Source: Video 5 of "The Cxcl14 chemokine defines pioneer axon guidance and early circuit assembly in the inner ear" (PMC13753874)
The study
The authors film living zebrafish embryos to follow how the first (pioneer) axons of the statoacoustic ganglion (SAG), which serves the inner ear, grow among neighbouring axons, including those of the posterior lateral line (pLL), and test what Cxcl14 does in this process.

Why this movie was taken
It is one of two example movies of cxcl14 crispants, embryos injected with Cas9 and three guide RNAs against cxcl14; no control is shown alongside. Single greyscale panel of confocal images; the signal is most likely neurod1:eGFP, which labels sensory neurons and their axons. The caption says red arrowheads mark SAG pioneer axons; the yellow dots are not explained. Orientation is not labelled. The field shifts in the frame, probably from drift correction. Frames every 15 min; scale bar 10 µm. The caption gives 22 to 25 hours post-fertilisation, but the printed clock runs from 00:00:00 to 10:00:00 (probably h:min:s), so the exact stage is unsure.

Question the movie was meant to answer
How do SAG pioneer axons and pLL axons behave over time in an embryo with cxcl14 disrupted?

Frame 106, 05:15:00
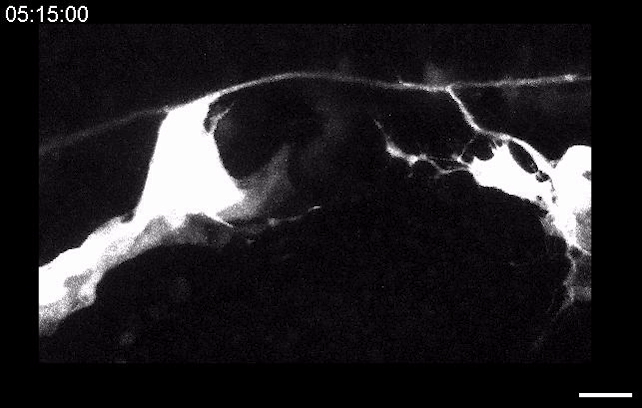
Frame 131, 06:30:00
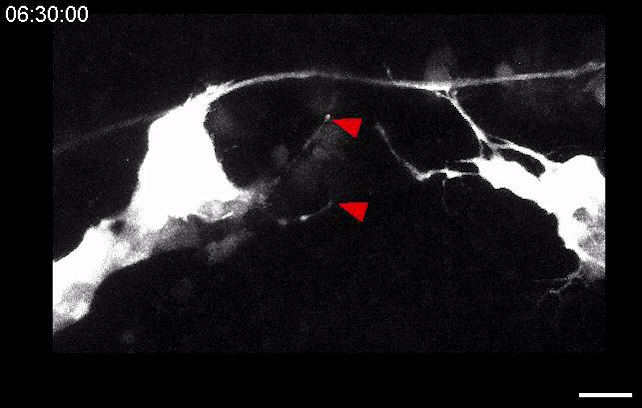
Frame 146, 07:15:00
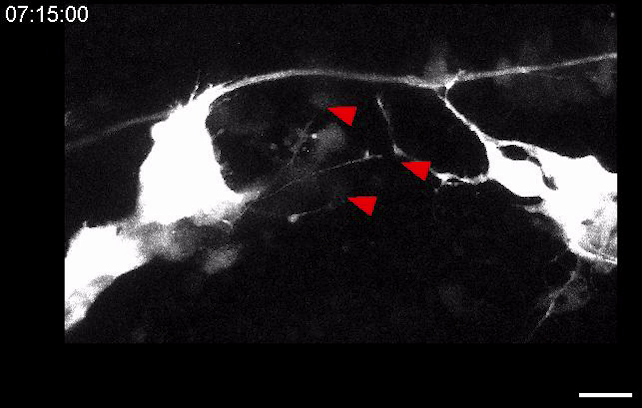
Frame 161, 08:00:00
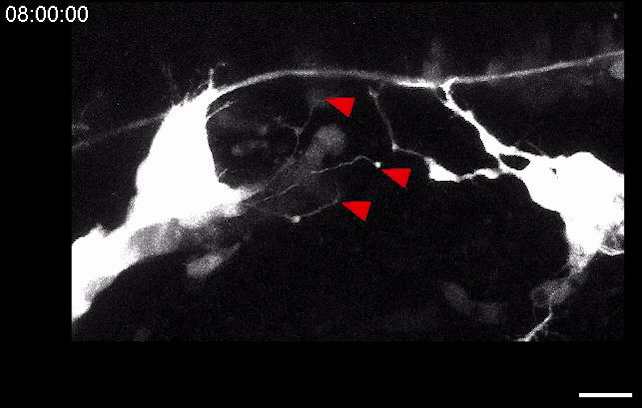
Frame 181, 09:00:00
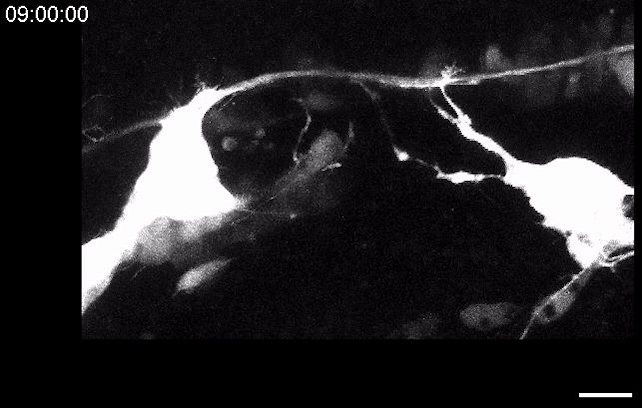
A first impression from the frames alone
A neurod1-expressing cell stands apart from the ganglion, becomes spindle-shaped and grows a process away from the pLL. The earlier notes do not follow this cell. A dim patch lies beneath the ganglion edge by about 06:00, stands clearly apart by 06:30-07:15, then brightens and becomes spindle-shaped by about 08:45-09:00. From about 09:00 it extends a thin process from the end pointing away from the pLL, and this is a distinct thick-based process at 10:00. It may be a neuroblast leaving the otic epithelium, or a young SAG neuron polarising outside the ganglion. Axon growth before joining the ganglion, or in an unusual direction, would be of interest for pioneer identity. Its origin is not resolved.

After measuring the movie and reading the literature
One stray nerve-cell precursor brightens and grows a process
In one cxcl14-disrupted zebrafish embryo, one young nerve cell separates from the edge of the inner-ear ganglion, brightens and, in the last hour of the film, puts out a thin process away from the lateral-line nerve; it looks like an ordinary young migrating or differentiating nerve cell, and its identity is untested.

What cannot be tested comes first: no marker gives this cell's identity or tells axon from protrusion, there is no depth information, the film ends an hour after the process appears, and no control matches. The claim covers one cell in one embryo; 0 of 5 other movies opened show the process, and only two of those show a comparable field.

The cell is real. Up to about 05:30 it is part of a dim band under the bright ganglion; a gap opens at 05:45-06:15 and a separate cell is left by 06:30-07:15. Its peak signal rises about threefold, from 74 at 06:00 to 231 at 10:00, over a background near 10. Some of this could be focus.

The first reader's account needs changes. The cell is already tapered towards the pLL from about 07:30. A process appears at the opposite end at 09:00 (17 px) and measures 27-38 px from 09:15 to 10:00, first thin and beaded, later thicker. By eye the pLL-side taper has shortened by 09:45, but its measured length fluctuates and its end is partly covered by a dim layer, so a true reversal of polarity is not established. The soma moves about 49 px relative to the tissue, away from the pLL and outward, but about three quarters of this precedes the process. The process therefore does not lead the movement. Micrometre values are uncertain, because the scale bar disagrees with Video 4.

Most likely it is a neurod1+ neuroblast or young neuron on the ganglion margin. The nearest paper opened, PMC10651105, shows delaminated otic neuroblasts that protrude, elongate, separate from neighbours, move anteriorly and sometimes join the anterior lateral line ganglion. Its cells mostly coalesce, while this one's gap to the ganglion mostly widens. A facial epibranchial cell is the main rival: PMC3170370 films such cells switching on the same reporter beneath the ear, and similar dim cells appear near the pLL ganglion in the same hours. Starting in the subganglionic band argues against it, though overlap in projection is possible.

In the other crispant an isolated dim cell brightens, tapers towards the ganglion and merges with it: the opposite direction. In Video 1 dim edge cells become part of the ganglion outline, but it lasts about four hours.

The source text read does not mention the cell. Its figures were not available, so the Fig. 4B stills of this embryo remain unchecked. The result is a clear single example of known kinds of neuroblast behaviour; nothing links it to cxcl14 or to pioneer identity.

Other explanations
1. Epibranchial (facial/geniculate) neuroblast or neuron in another plane, about 0.28. FOR: PMC3170370 films the same reporter line and sees cells ventral to the otic vesicle switch on EGFP and migrate; dim cells near the pLL ganglion appear and brighten at 07:30-10:00 in this movie. AGAINST: this cell starts within the subganglionic band and moves away from it; those films start at 31 hpf. In projection the starting position could be overlap, so this is not excluded.
2. Cell still in the otic epithelium (sensory or hair-cell precursor), about 0.07. FOR: pre-delamination neuroblasts have filopodia; no epithelial marker. AGAINST: elongated soma with one thin process, moving relative to the band.
3. Another neuron's axon passing behind the soma, about 0.03. AGAINST: begins as a short tip at 09:00 and has a thick base at 10:00. FOR: length jumps from 17 to 36 px in one 15-min step.
4. Drift, focus or display artefact, about 0.02. AGAINST: flat background, stable registration.
5. A cxcl14-loss effect: not testable (one cell, mosaic F0 embryo, no matched control).

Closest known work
PMC10651105 (opened) is the nearest: single-cell imaging of delaminated otic neuroblasts in Tg(neurod:eGFP). Same: rounding, protrusions, elongation, separation from neighbours, anterior migration, occasional entry into the aLL. Left as new: a process pointing away from the pLL after a pLL-facing taper, in one cell; the shortening of that taper is only weakly measured.
PMC3170370 (opened): epibranchial neuroblasts in TgBAC(neuroD:EGFP) switch on EGFP and migrate; 'unassociated' cells near the ventral otic edge in a prdm1a mutant. Differs: from 31 hpf, no process followed.
PMC3499369 (abstract only): SAG neuroblasts migrate, then extend processes bi-directionally.
PMC5561127 (abstract only): olfactory placode axons form while somata move away from attached tips; here the process is on the side towards which the soma moved.
PMC13753874 (source, opened): text read does not report the cell.

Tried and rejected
A clean 'polarity switch' was narrowed: the pLL-side taper does not shorten steadily (1-4, then 6-10, then 2 px). A leading process that drives migration was weakened: about 37 of 49 px of displacement comes before it. Phase-correlation registration failed on a version error and was replaced by masked NCC. Process-length values at 07:15-07:30 leaked into the ganglion and were dropped. A cxcl14-specific reading was rejected for lack of a matched control. Absolute lengths are not relied on because the 10 um bar may be mislabelled.

